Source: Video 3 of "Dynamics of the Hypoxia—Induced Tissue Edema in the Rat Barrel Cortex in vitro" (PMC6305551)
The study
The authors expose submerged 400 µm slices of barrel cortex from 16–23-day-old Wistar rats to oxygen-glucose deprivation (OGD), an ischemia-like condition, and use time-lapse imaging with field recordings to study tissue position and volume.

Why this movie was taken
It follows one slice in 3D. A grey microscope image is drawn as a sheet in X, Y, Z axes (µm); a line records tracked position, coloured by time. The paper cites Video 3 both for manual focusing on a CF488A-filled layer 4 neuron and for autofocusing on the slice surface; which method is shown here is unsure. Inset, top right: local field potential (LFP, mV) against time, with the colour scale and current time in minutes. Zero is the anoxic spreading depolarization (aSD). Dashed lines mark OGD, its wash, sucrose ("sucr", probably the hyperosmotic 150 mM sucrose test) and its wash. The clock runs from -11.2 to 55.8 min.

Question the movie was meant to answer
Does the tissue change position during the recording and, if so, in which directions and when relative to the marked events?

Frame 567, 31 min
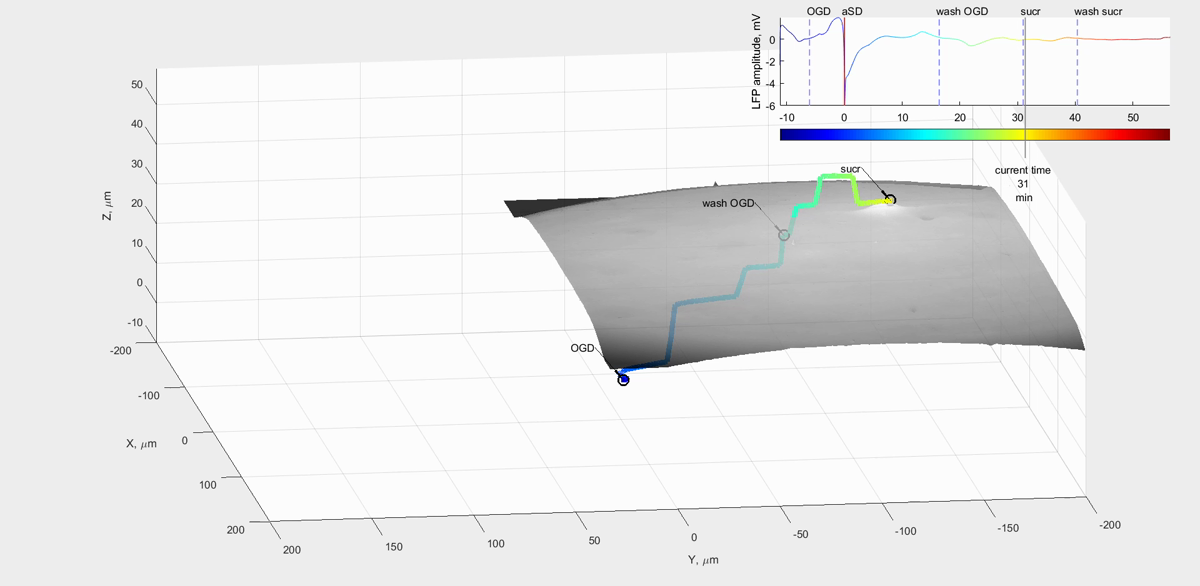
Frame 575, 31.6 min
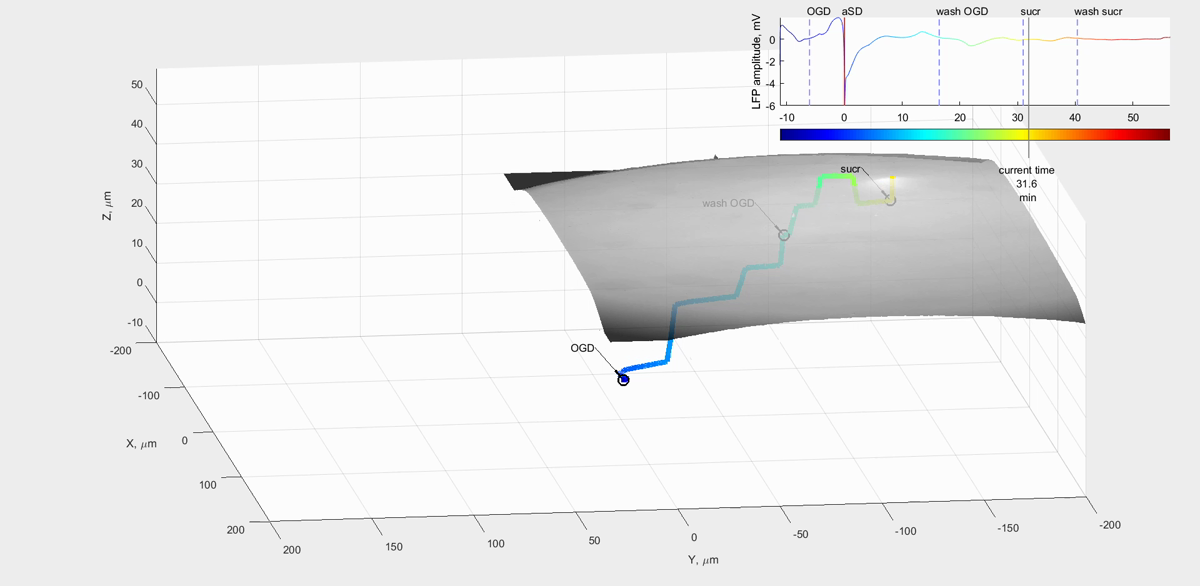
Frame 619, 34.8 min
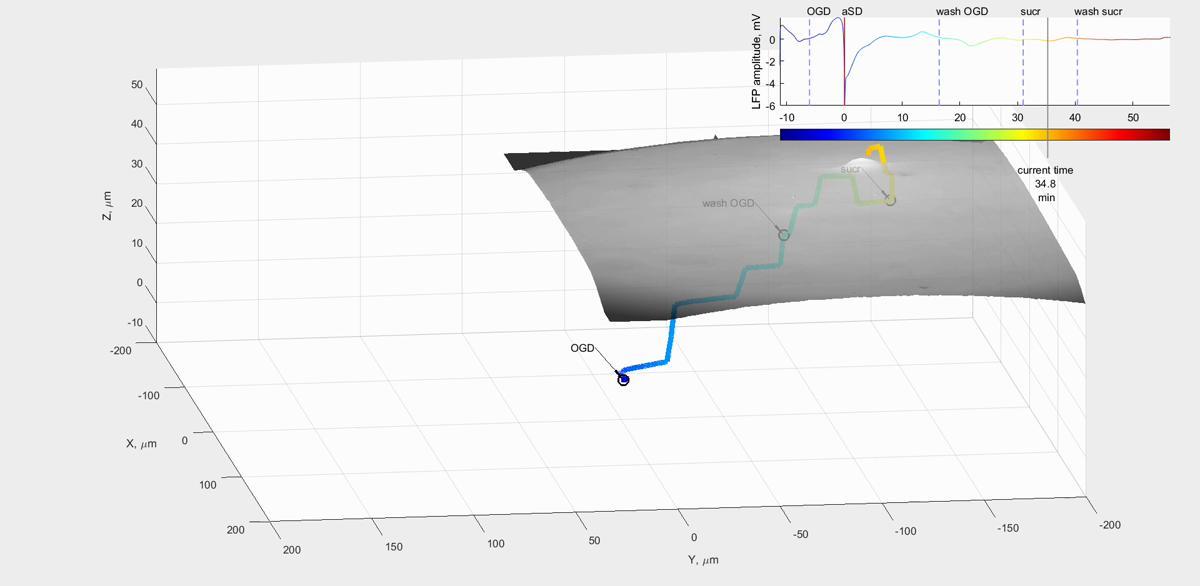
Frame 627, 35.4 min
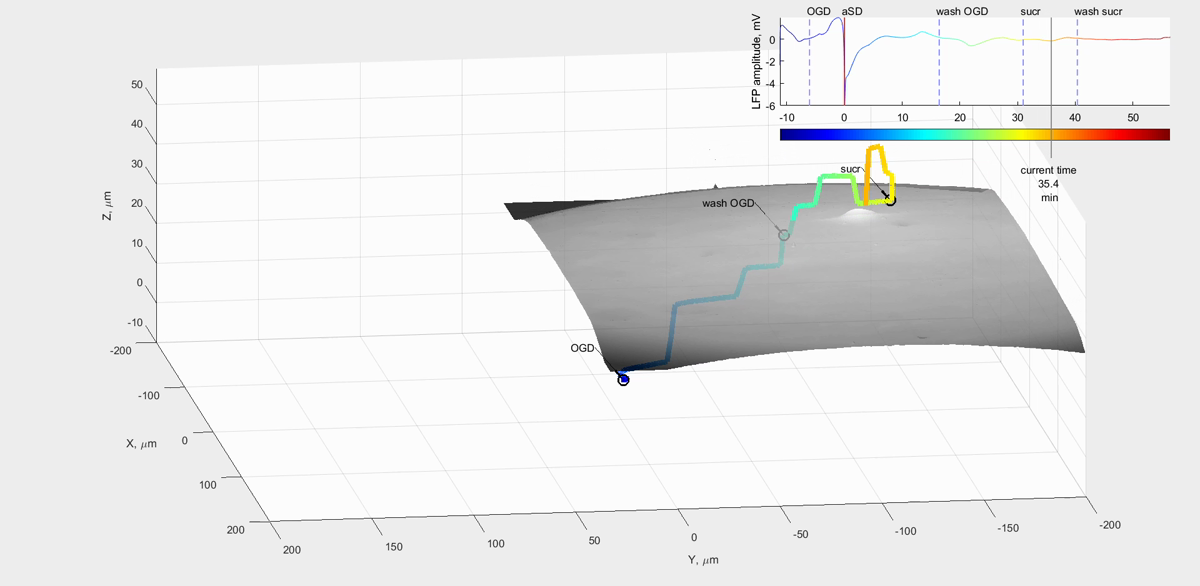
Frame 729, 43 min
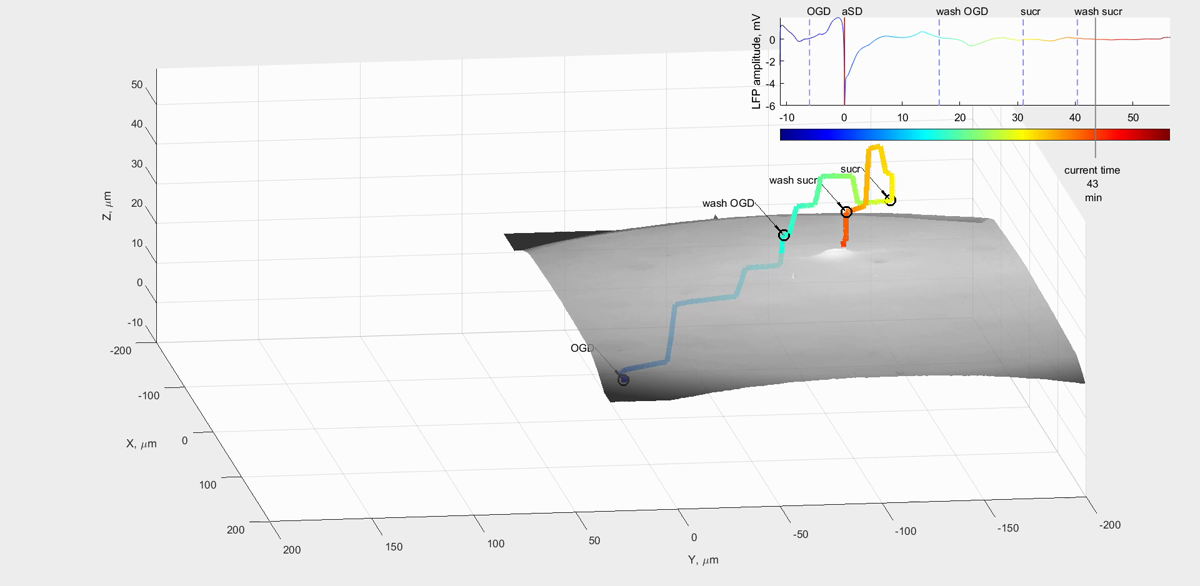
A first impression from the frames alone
Subtracting a refractive-index offset could unify the height loop: hidden thinning during sucrose and no rebound in wash. Seen: recorded height rises about 13-14 µm after sucrose onset, falls about 12 µm while sucrose still flows, then falls about 20 µm during wash and stays level. Established: 150 mM sucrose raises water's refractive index by about 0.007, and with an immersion objective the focal distance in the bath scales with index. For a working distance of 2-3 mm (assumed; the objective is not given) this predicts an apparent rise of about 11-16 µm, the same size as the rise seen. Inference: with that offset removed, the tissue would show little real rise, then roughly 12 µm of thinning within sucrose and perhaps 6 µm more by the end of the wash fall. Height would then agree with the sideways reversal instead of contradicting it.

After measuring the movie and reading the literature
Sucrose "height bump" may mostly be lens refocusing
When strong sugar solution is washed over a swollen brain slice, the slice seems to jump up before it shrinks; the jump is close to what sugar water would do to a water-dipping lens's focus, so the slice may really have been thinning, but no fixed mark was filmed to prove it.

Swollen cortical slices should shrink in hyperosmotic sucrose. In this movie the labelled neuron instead appears to rise, then fall, and then fall again when sucrose is removed, just when shrunken tissue should re-swell. The first reader proposed that the lens explains the odd parts. The decisive control, a fixed mark seen through the same switch, was never filmed, so cause stays inferred.

What is seen, in one slice: +7, +7 and -14 µm in sucrose, -7 and -14 µm in wash, then a level trace. The steps are multiples of 7 µm because this is the manually focused neuron of Fig 3C. A +14 µm rise is not rare for this slice: after the depolarization, 8% of earlier 2.5-min windows contain one, and height also rose 14 µm within 5 min of the OGD wash, which hardly changes index. The falls are different: no earlier window fell by more than 7 µm, against 21 µm in the first 3.3 min of sucrose wash.

What is calculated: the Methods name a water-immersed 40x/0.80 objective. With its catalogue working distance of 3.3 mm and a flat front lens, 150 mM sucrose would read as an 18-28 µm rise, 22 µm at best focus. The paper's text gives 21 ± 8 µm at 2.2 min in 11 slices. In both individual traces available, this one and Fig 5C, height drops quickly at washout (21 and about 16 µm), opposite to osmotic re-swelling.

What speaks against: this slice's rise is smaller than predicted. The averaged Fig 5D trace rises only about 12 µm over an already climbing baseline and shows no washout step, although wash times varied. Fig 5C goes on falling for minutes after washout. In wash the sideways track returns about 14 µm while corrected height is flat. Buoyancy in the denser bath would mimic optics at both switches.

Subtracting 18-22 µm, this slice shows little or no real rise, about 20 µm of thinning in sucrose and almost no change in wash. The reader's smaller offset left 6 µm of thinning in wash. Early sideways reversal agrees with thinning in sucrose. 

The paper reports the bump as height, without index correction. Focal shift is textbook; PMC4536040 measures it for other lenses. New is only its application to this bump. The consequence is limited: edema before sucrose and shrinkage after full washout stand; heights read while sucrose is present are doubtful.

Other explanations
(a) True lift by buoyancy: sucrose makes the bath denser and the slice is held at only two borders. Same sign and timing at both switches; untested; about 0.17 as the main cause.
(b) Curling or bowing as the exposed top shrinks first: gives a transient rise and sideways motion, not simply a fast fall at wash; about 0.08.
(c) Continued post-OGD swelling plus 7 µm manual steps: can produce +14 µm by itself but not the falls, nor the peak in 11 autofocused slices; about 0.07.
(d) True osmotic swelling in sucrose: wrong sign for a poorly permeant solute; about 0.03.
(e) Display rescaling: axes fixed, and the step scale agrees with Fig 3C and the Z axis; rejected.

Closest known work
Nearest: PMC6305551 (source, opened): same bump in 11 slices, taken as height.
PMC4536040 (opened in passages): measures focal shift from index mismatch and states the paraxial index-ratio rule; same principle, but oil/high-NA lenses and micrometre depths, not a bath switch over millimetres.
PMC7643106 (passages): same preparation; mechanical artefacts of edema, no hyperosmotic focus correction in the passages.
PMC10216112 (passages): OGD swelling by light transmittance, not surface height.
PMC5582871 (keyword search only, no match).
Left as new: applying the known shift to this published bump, with the size estimate and the wash-side argument.

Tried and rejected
Digitising Fig 5 in the sandbox: no figure files there, so Fig 5 numbers are by eye. Bright-spot centroid jumped at refocus steps; replaced by path-tip tracking. Extra blur of the neuron in sucrose: the rendering saturates and the predicted residual aberration is small, so uninformative. My first claim that no step follows an index-free switch holds for OGD onset only (0 µm in 5 min) and fails for OGD wash (+14 µm in 5 min); withdrawn. Five searches on focal shift or refractive index in baths or slices found no earlier report of this error in slice height. No paper confirming the working distance was found. The reader's claim that corrected height agrees with the sideways track holds in sucrose but not in wash.

